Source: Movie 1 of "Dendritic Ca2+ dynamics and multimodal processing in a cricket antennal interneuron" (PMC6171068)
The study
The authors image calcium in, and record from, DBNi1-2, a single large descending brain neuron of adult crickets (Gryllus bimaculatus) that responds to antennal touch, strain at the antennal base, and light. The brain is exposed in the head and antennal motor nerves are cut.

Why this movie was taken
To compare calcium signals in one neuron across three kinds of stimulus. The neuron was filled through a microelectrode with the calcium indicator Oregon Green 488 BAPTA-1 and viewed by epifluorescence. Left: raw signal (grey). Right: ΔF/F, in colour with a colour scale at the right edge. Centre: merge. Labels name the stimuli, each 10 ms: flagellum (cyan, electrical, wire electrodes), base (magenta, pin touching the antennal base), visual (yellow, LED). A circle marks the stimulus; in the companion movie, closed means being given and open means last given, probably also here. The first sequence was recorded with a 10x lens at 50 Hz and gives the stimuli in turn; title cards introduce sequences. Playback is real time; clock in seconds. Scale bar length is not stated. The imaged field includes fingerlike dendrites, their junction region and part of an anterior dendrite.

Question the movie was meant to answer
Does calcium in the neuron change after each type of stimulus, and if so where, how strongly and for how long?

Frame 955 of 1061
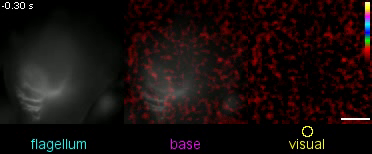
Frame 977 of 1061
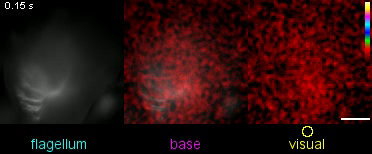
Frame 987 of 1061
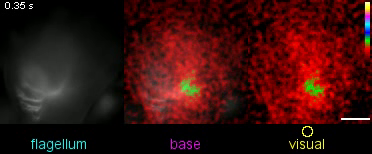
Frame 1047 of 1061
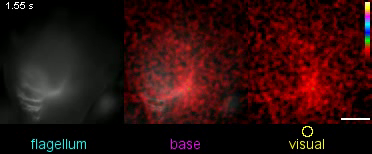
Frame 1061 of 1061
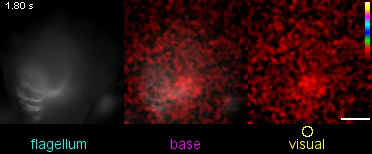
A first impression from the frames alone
Light-evoked calcium climbs for over half a second after a 10 ms flash. Seen: the rise is coherent at 0.15 s, still strengthening at 0.40 s and peaks at 0.55-0.60 s (note 17), whereas the earlier 10x sequence peaked about 0.15 s after the flash (notes) and touch at about 0.2 s. From peak, light and touch both need roughly a second to halve, so slower clearance is a poor explanation for the late peak. Inference: calcium entry itself lasts longer here, by a prolonged spike burst, a slow or OFF-like visual relay, or release from stores. In the sequence, preceding antennal stimuli may have shortened or depressed the visual drive, which would be cross-modal history dependence in one neuron.

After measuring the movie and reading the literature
Same cricket neuron, fast and slow light responses
In one of two averaged recordings from the same cricket brain neuron, calcium after a brief light flash climbs for about half a second instead of jumping within 0.2 seconds, but a difference or mislabelling of frame rate could explain much of the contrast.

The tests that could settle the cause are missing: no voltage, no single trials, no interleaved flashes at one frame rate, and no check of the true frame rate. What follows rests on two averaged runs from one animal, one slow and one fast.

In the light-alone run, calcium in the process beyond the finger junction climbs rather than jumps. It starts at about 0.1 s, pauses near 0.7% at 0.2-0.25 s, and peaks at 1.4% about 0.55-0.64 s after the flash. The grey panel shows the same climb and a responseless blob stays flat. The observation is real in the file.

In the sequence, the same flash follows flagellar and base stimulation in the same field. Calcium jumps within 0.1 s and peaks at 0.16-0.20 s, but also reaches 3.4%, more than twice the light-alone peak. Touch therefore did not depress the visual calcium response; if history matters, it facilitates.

The slow section carries a running average of about four frames, 0.2 s on its clock. Applied to the fast trace this gives a 0.17 s rise, short of the 0.39 s seen. One step followed by decay fits poorly; two steps near 0.14 and 0.39 s, or half a second of steady entry, fit equally well. The steady-entry fit starts before the reported spike latency of 53 ms, which counts against it. Late or variable spikes averaged over trials, or a different adaptation to the imaging light, could prolong entry. That is untested.

A dull rival is equally likely. Only the legend gives 20 Hz for this section; Methods say 50 Hz. Stretching the fast trace 2.5 times, exactly 50/20, matched best of six factors, with 3 close behind. A wrong clock would bring the peak to about 0.22-0.25 s. Against it, the printed clock gives a decay of 1.2-1.3 s, close to the paper's 1.4±0.4 s, and the noise is lower, as longer exposures predict. Neither decides.

The paper does not report the slow rise. It says calcium peaks within 40 ms of spiking for every modality, and all four visual traces it plots are fast. The nearest other paper I opened, on bush-cricket auditory neurons, shows a 330 ms peak to a long chirp but 40-60 ms to 20 ms pulses. What is left as new is one run that disagrees with its own paper's text. Flashes alone and after touch, interleaved at one frame rate with voltage recorded, would settle it.

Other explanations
1. Time base or export artefact (about 40%): 50 Hz frames labelled 20 Hz. For: Methods say 50 Hz, 20 ms exposure, only the legend says 20 Hz; 2.5x is the best stretch tried. Against: the legend and the 0.05 s clock steps are explicit; rescaled decay would be about 0.5 s, well below 1.4±0.4 s, although the sequence flash itself decays at about 0.6 s, shortened by a falling, clipped baseline; noise is 2.1 times lower in this run, as longer exposure predicts, but trial numbers are unknown. The best stretch also needs a -0.05 s shift, and 3x fits nearly as well.
2. Temporal smoothing alone (under 5%): shown to be present, but gives a 0.17 s rise, not 0.39 s.
3. Cross-modal history (about 5%): depression of amplitude is contradicted, since the flash after antennal stimuli gives the larger response. Facilitation or sharpening rests on 1 against 1 averaged run, confounded with frame rate, run order, adaptation to the imaging light and dye state.
4. Store release or slow OFF relay (about 6%): no pharmacology, no flash-length test; similar early and late maps do not separate these.
5. Slow clearance (under 3%): a single step with slow decay does not fit.

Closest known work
PMC6171068 (source, opened): nearest; same neuron, flash and dye. It reports and plots fast visual calcium rises; it does not report the slow run.
PMC11106180 (bush-cricket TN-1/ON-1, OGB-1; passages opened): 20 ms sound pulses peak in 40-60 ms, a longer chirp at about 330 ms. Same: prolonged rise in an OGB-1-filled neuron under prolonged drive. Different: there the stimulus is long; here it is 10 ms.
PMC9734236 (cricket descending auditory neuron; passages opened): no relevant visual calcium data in them.
Left as new: one averaged light-alone run whose slow rise disagrees with the paper's own text. Seven searches showed no report of it or of touch history reshaping light-evoked calcium in this cell. Gebhardt and Honegger 2001 did not come up and was not read.

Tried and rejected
Colour-map artefact: rejected, raw panel agrees. Drift or different field: rejected. ROI choice: rejected, 9 of 9 ROIs. Temporal filter alone: present but insufficient. Single step with slow decay: rejected. Lamp drift: control blob flat. Inconclusive: true frame rate from noise level; second event against sustained entry. Failed runs redone: noise correlation (redone in 27 and 32) and step fits (redone in 37).

